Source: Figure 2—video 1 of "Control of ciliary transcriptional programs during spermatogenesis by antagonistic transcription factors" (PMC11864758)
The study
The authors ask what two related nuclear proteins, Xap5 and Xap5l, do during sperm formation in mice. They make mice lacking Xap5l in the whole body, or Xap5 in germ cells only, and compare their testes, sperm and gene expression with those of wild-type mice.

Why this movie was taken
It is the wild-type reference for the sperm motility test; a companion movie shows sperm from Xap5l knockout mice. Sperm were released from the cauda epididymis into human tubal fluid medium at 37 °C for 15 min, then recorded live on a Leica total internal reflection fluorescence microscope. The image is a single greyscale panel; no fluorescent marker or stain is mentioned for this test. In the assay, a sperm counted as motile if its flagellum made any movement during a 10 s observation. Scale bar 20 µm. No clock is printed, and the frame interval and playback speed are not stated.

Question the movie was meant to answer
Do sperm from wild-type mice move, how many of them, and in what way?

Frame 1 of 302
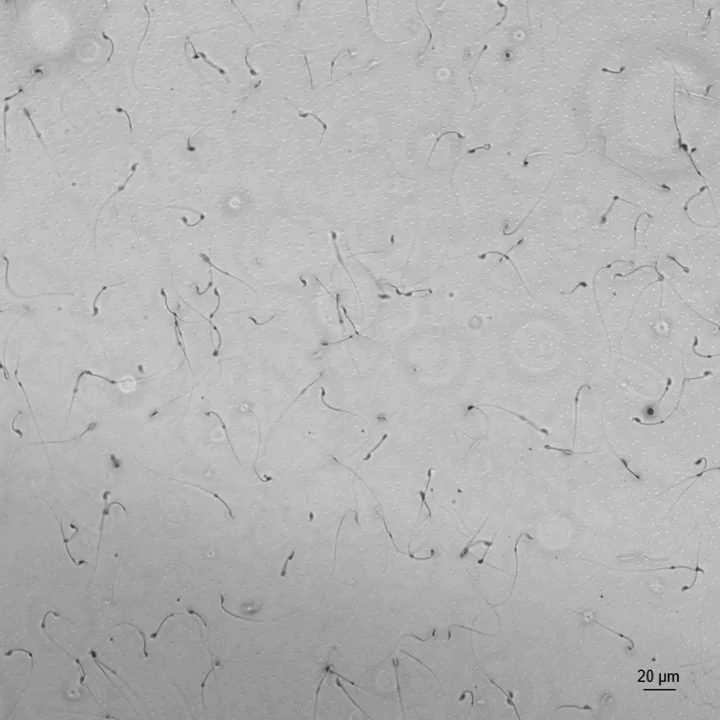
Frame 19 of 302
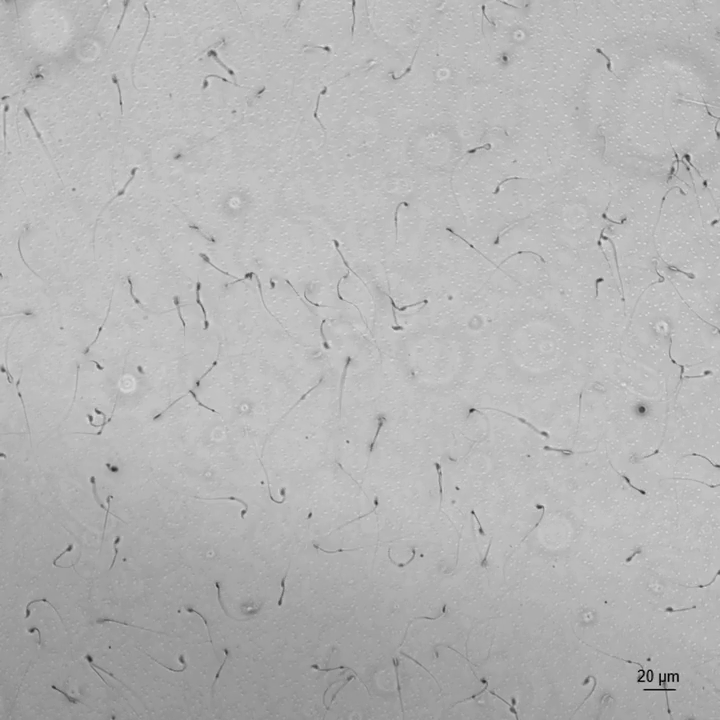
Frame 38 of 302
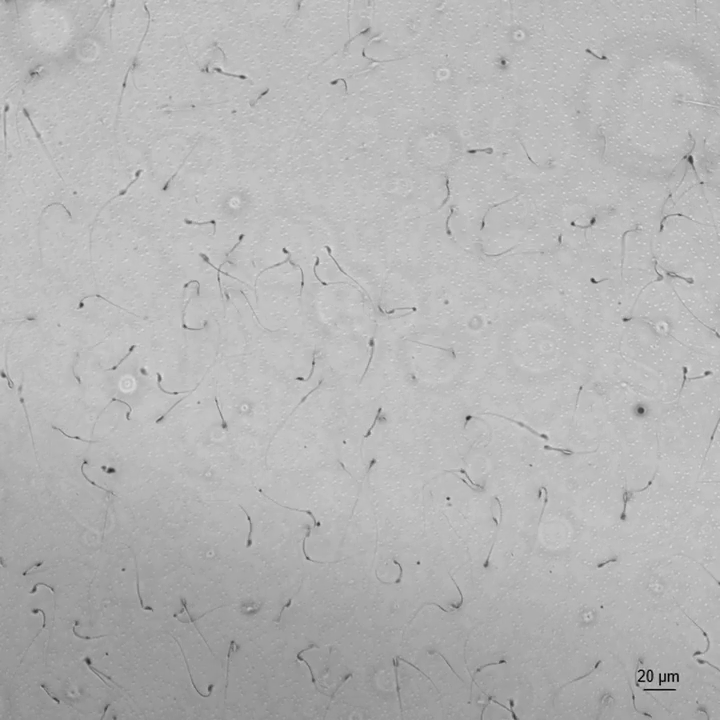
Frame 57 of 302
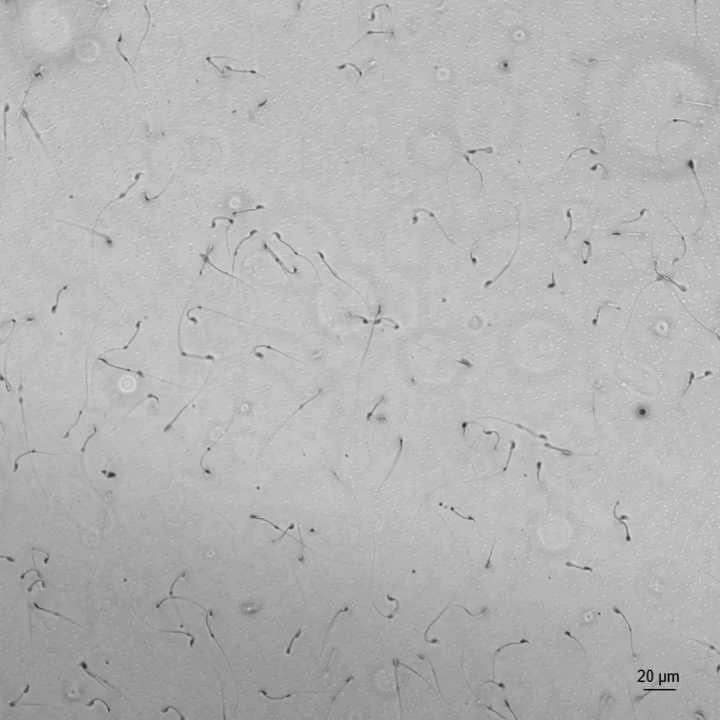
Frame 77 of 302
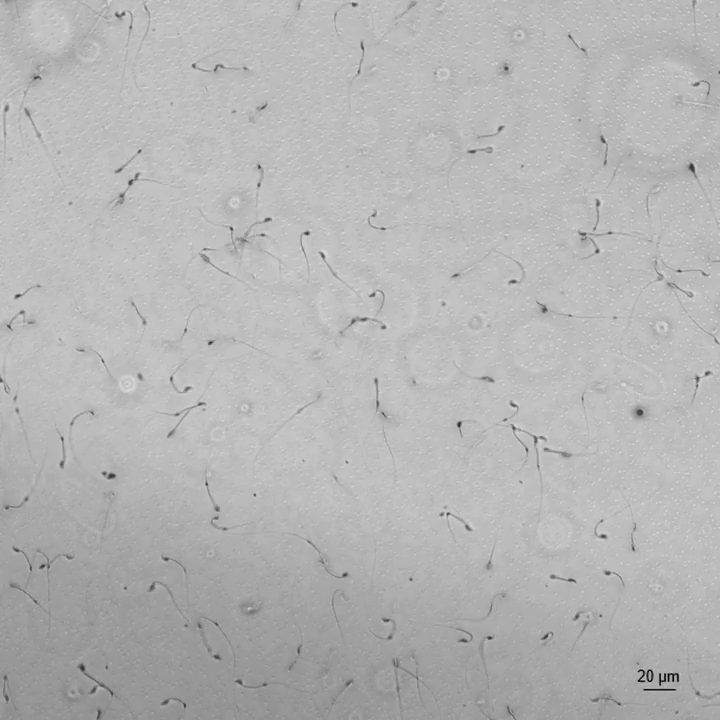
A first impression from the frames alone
A jackknifing, linked unit, either two joined sperm or one sperm with an opening loop, may persist for nearly the whole recording. Seen in frames: a compact figure of two dense limbs meeting at a hinge appears as a narrow loop (26, 38, 44), a staple (104-121), a V (144-198), an open loop or triangle (207-233) and a closed loop again (257-270). Its successive positions join into one plausible downward path of roughly 100 µm. The notes treated the fold-open-fold pair only at frame 241 and judged contacts brief. Inference: if this is one object, at least one bond outlasts the clusters that loosen within tens of frames. It could be a head-to-head or droplet-to-droplet dimer, or one sperm whose flagellum is fused into a hinge at its droplet. The limbs open and close, so a motor is working, but much of the travel runs with the slow drift. Identity across sampled frames is not certain, especially at 108-144, when it lies at the crop edge.

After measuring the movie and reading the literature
Two sperm joined at the heads, then parting
In a normal mouse sample, one pair of sperm, apparently both with folded-back tails, stays stuck head to head for about 260 of 302 frames, hinging open and shut as it travels, and then comes apart.

What cannot be settled comes first: with no stain, clock or high-speed imaging, neither the nature of the bond nor what drives the hinge can be tested, and the report rests on one wild-type pair and one knockout pair.

Within those limits the sighting is real. One structure can be followed from frame 1 to about 261 without replacement by passing cells, including 108-144, where the first reader doubted identity. At 212-243 another sperm slides over and along it and leaves while it stays intact.

Two dark heads meet at the hinge. Each limb runs to a dark dot about 15 um away, which I infer is the droplet at the end of the midpiece. One limb is plainly double, the other less clearly so: the tail folds back at the dot and passes its own head. The best reading is two hairpin-bent sperm joined head to head, not one folded cell and not a droplet-to-droplet pair. The ending decides for two cells. One limb goes out of focus at 263-267 with heads 9-12 px apart, they approach to 8 px at 269, and by 272 they are 32 px apart as two bodies, each with a head. The exact release frame is therefore uncertain within 263-272. The limbs parting was listed by the reader as a refutation; it limits the bond to about 86-89% of the file but confirms the pair.

The hinge angle ranges from 37 to 178 degrees with 17 swings over 45 degrees, well above landmark error of about 10. Net travel is about 110 um. In 5 of 5 windows the pair moved farther than every one of 52-75 drifting spots, so drift is a minor part; tail propulsion is inferred. One frame in six is a repeat.

The knockout movie has a head-joined pair that stays together through frame 302. It repeats the joining but not the release, and only one partner looks rod-like. Head-joined pairs are thus not confined to wild type; frequency was not measured.

The source paper's searched text, Figures 1 and 2, and the other items opened do not mention joined sperm. Its parts are known elsewhere: head-attached mouse sperm 'duos' with reversible attachment in PMC4354980, and hairpin tails with droplets, present in some control sperm and raised by low osmolarity, in PMC9941515. What remains is a single filmed instance of the two together, with release: a genuine observation of low interest.

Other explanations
Single sperm with an opening loop or fused hinge: excluded by two heads and two separated bodies; about 0.01.
Different cells in turn: excluded by continuous following; about 0.01.
Droplet-to-droplet dimer: dots lie at the far tips, heads at the hinge; about 0.02.
Head-to-head but with only one true hairpin partner: about 0.15.
Held by hooks or tangled tails rather than adhesion: not tested, about 0.3 within the head-to-head reading.
Passive object in drift: exceeded all drifting spots in 5 of 5 windows, though jostling by crossing sperm could add some motion; about 0.03.
Codec artefact: repeated frames cannot create it.

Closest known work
Nearest: PMC4354980 (Babcock 2014; passages read): mouse sperm in vitro attach to each other usually at the head, involving the apical hook; shows a tethered duo, 'two cells attached together at the head', and proposes reversible attachments. Same: head-joined duo. Left as new: apparent hairpins in both partners, and release of a duo in view; neither was in the passages read.
PMC9941515 (Odf4; passages read): hairpin flagella with droplet; postcopulatory control 6.3%; control hairpins rise to about 60% at low osmolarity; principal piece still motile in mutant. Same: limb shape. Differs: single cells in passages read.
PMC11584178 (passages read): linkage rare in house mouse in vivo, no speed gain.
PMC8471468 (passages read): house mouse aggregates do not typically attach by hooks.
PMC7463926 (search opening only): head-to-head agglutination in many mammals.

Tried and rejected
Nearest-blob tracking of droplets and hinge jumped between limbs and lost the object; replaced by hand landmarks. Two single dark spots used for drift latched or jumped; many spots in windows were used instead. KO pair 'visible until about frame 271' was a crop effect; it stays joined to 302. Wide WT frames show other sperm touching, but I did not track or count other pairs or hairpins. The lower partner's fate after about frame 281 is unresolved.

